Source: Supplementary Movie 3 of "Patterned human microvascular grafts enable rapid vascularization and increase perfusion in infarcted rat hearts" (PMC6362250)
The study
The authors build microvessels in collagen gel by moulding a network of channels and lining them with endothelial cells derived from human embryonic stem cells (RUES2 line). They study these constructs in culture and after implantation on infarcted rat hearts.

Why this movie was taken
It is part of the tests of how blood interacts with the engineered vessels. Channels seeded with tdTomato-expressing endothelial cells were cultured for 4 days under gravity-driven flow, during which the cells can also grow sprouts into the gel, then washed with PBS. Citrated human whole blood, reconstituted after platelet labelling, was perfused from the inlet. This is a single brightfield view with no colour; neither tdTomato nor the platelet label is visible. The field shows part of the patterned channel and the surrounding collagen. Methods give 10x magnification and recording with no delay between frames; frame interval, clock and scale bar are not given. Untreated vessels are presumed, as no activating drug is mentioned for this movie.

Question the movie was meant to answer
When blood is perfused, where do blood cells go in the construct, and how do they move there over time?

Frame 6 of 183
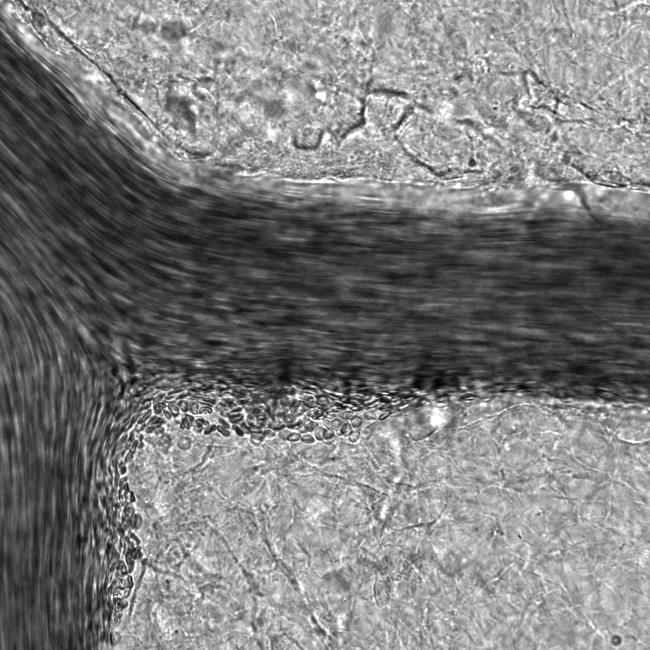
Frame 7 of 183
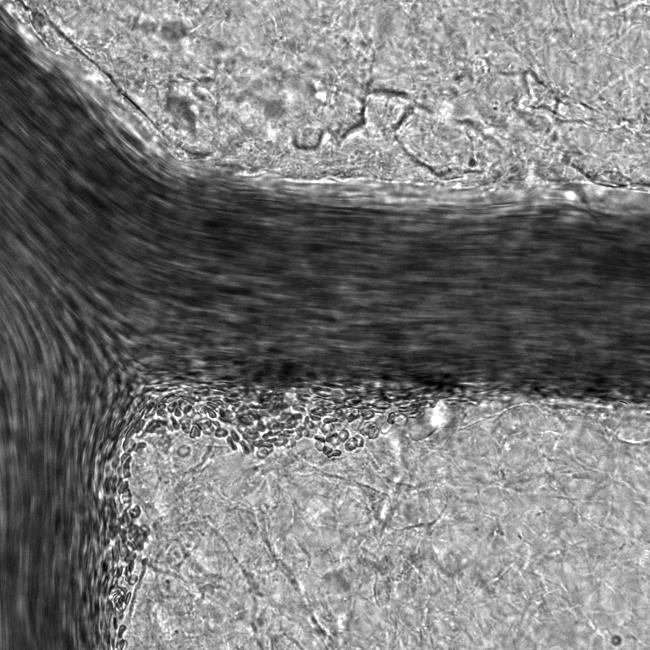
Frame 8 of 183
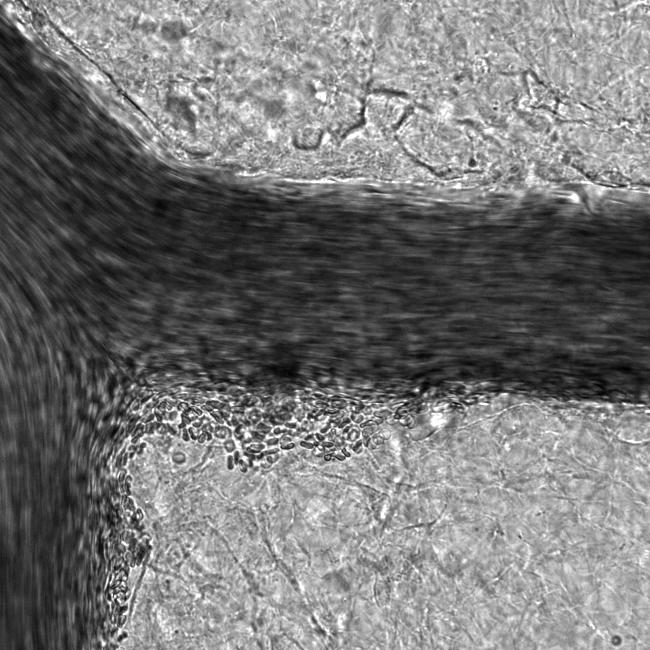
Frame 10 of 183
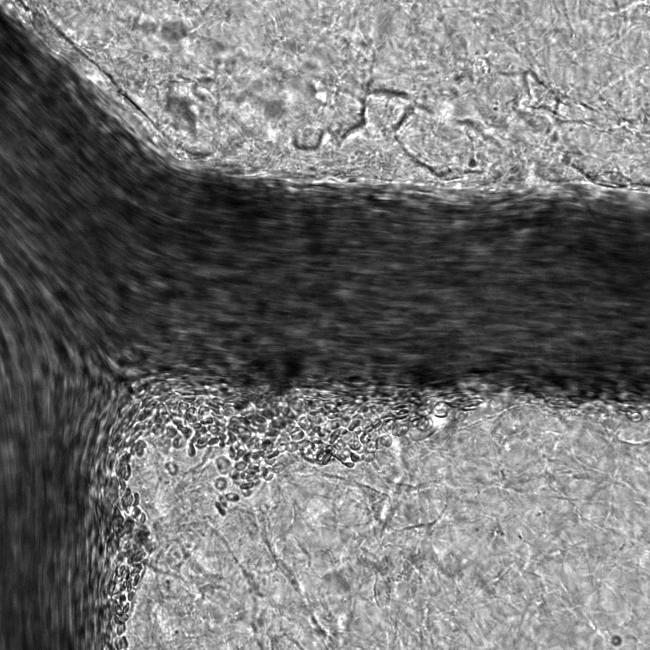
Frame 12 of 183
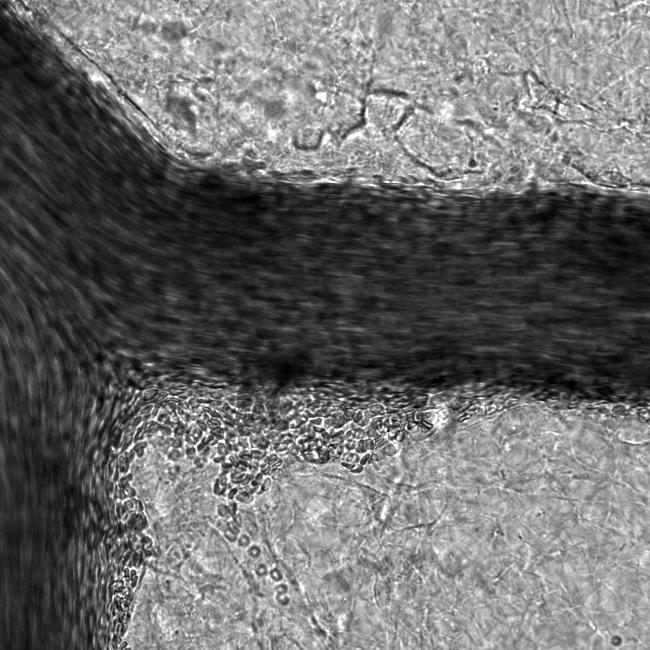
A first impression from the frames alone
Fixed dark zones grow within the flowing lumen, and the junction zone extends into an arc beside the leaking upper wall. Frames: a dark spot by the lower wall appears within a few frames of pocket filling and stays in place. Others appear later (about frames 18-27), and the junction spot grows and joins a dark band along the upper wall by roughly frames 60-106. The zones lie next to places where blood has left the channel. Inference: red cells are probably accumulating out of plane in recesses, vertical sprouts or a delaminated floor or roof, possibly continuous with the side spaces. This would make blood escape strongly three-dimensional and partly hidden in this view. Slow settling of red cells or a growing mural aggregate are alternatives. The notes record the zones but not their growth or their match with wall openings.

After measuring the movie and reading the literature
Hidden patches darken over flowing blood
In one engineered vessel, six fixed patches within the channel outline kept darkening for long after the rest had levelled off, most likely because red cells packed into sprouts or recesses above or below the stream, which this flat view cannot prove.

No depth image exists for this field, so where the dark material sits is inferred. What is seen is firm. When blood enters this vessel the whole channel darkens, then mid-lumen stops: 1.32 at frame 12, 1.46 at frame 182. Six of six named zones go on darkening relative to matched lumen. Of 120 tiles over the channel strip, 23 lose more than 40% of brightness between frames 25-30 and 151-183, all in or beside those zones, while 45 stay within 10%; 29 darken by 20-40%, so the change is concentrated but not exclusive. The arc is formed by a junction patch and an upper-wall patch growing toward each other, connected by frame 32 at a relative threshold and still filling to about frame 129. Drift and illumination do not explain it. Clipping near black prevents late amounts from being read.

The first reader's observation is right; the reading is partly supported. In frames 17-28, relative fluctuation matches neighbouring lumen within 20% in six of seven regions, most of them already darker. Blood was then still moving behind a filter, so these were not full-height plugs. The right end fails this test, and from frame 61 clipping spoils it in four regions. The test cannot tell a recess from a thin mural layer. Slow filling of blurred and visible side spaces is seen in the same field, and a bead movie shows a blurred patch within a channel brightening from 47 to 138 while flanks reach 72 and 59. Movie 6, probably the same field, has four of six zones clearly dark and stable; the dome is weak, the right end absent, and lumen-only registration failed.

I favour red cells packing into sprouts or recesses above or below the channel, about 65%. Published sprout density makes roof and floor sprouts likely (Fig. 1e), but the broad arc seems too wide for one sprout, and some zones fill later than visible side spaces. A seam at the collagen lid cannot be separated from a recess. A mural aggregate stands at about 20%: platelet signal lies beside two zones without visible growth. Continuity with the leaking wall is adjacency only.

The paper already reports cells entering sprouts and stopping. The consulted figures and supplements do not describe these zones. What remains new is small: their measured growth in one field, and a caution that flat views can hide blood-filled volume. A z-stack followed by buffer wash would decide.

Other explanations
1. Mural red-cell/platelet aggregate on floor or roof, about 20%. It passes test (b) equally. For: slow growth; static platelet fluorescence beside 2 zones in Movie 6. Against: that signal lies at the edge, not across the zones, and hardly changes over 60 frames (38.9 to 38.6; 38.7 to 40.1; 34.7 to 35.6); citrated blood; paper reports few clumps and full washout. Platelets beneath dense red cells could be hidden, so absence is weak evidence.
2. Settling on the channel floor, about 10%. For: slow course, 29 of 120 tiles darken mildly. Against: mid-lumen is flat and 45 of 120 tiles stay within 10%. Settling inside a recess belongs to the main explanation.
3. Delaminated seam with the separate flat collagen layer (Methods): a form of the main explanation; no seam is seen, and it cannot be separated from sprouts here.
4. Illumination, focus, drift or display artefact, about 5%. Clipping exaggerates late blackness but not the early growth.

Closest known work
Nearest: PMC6362250 (source, opened): same movie; red cells enter sprouts and stop. New here is only the measured growth of 6 zones projected over the lumen, and their probable out-of-plane position.
PMC6918119 (opened passages): whole blood in engineered vessels; bound and extravasated red cells and petechiae in brightfield after washing. Same kind of escape; no growing zones over the lumen in the passages read.
PMC4522708 (opened passages): red cells bind platelet-VWF thrombi in stimulated vessels; supports the mural rival, under activation and with ADAMTS13 inhibited for marked obstruction.
PMC3514279 (abstract in search only, a check, not opened): sprouting in all x, y, z planes.
Searches: checks.

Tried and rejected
- Duplicated frames, drift, gel illumination change: rejected.
- One-way spread of the junction zone: rejected; both ends grow.
- Moving-texture test: supports a filter over moving blood in 6 of 7 regions early; right end 1.34 against. At frames 61-90, four regions give 1.71-2.67 with 35-51% clipped pixels; at 151-183 up to 8.11 with 91% clipped: uninterpretable.
- Frame-to-frame static texture in zones is weak (5-frame correlation about 0.1-0.35, mid-lumen about 0) and does not identify the layer.
- Movie 3 to Movie 6 registration: whole-frame high-pass r=0.39 near shift (25,40), versus 0.14-0.28 for mirrored, rotated or transposed controls. Against: whole-frame raw correlations of flipped images are also high (0.70-0.76 versus 0.83); lumen-only scan did not pick that shift (r=0.34, rank 223 of 910; best 0.58); pooled dark/light contrast only 33.1 versus 33.7. Same field is therefore called probable, from layout and shapes.
- A check script returned nothing.

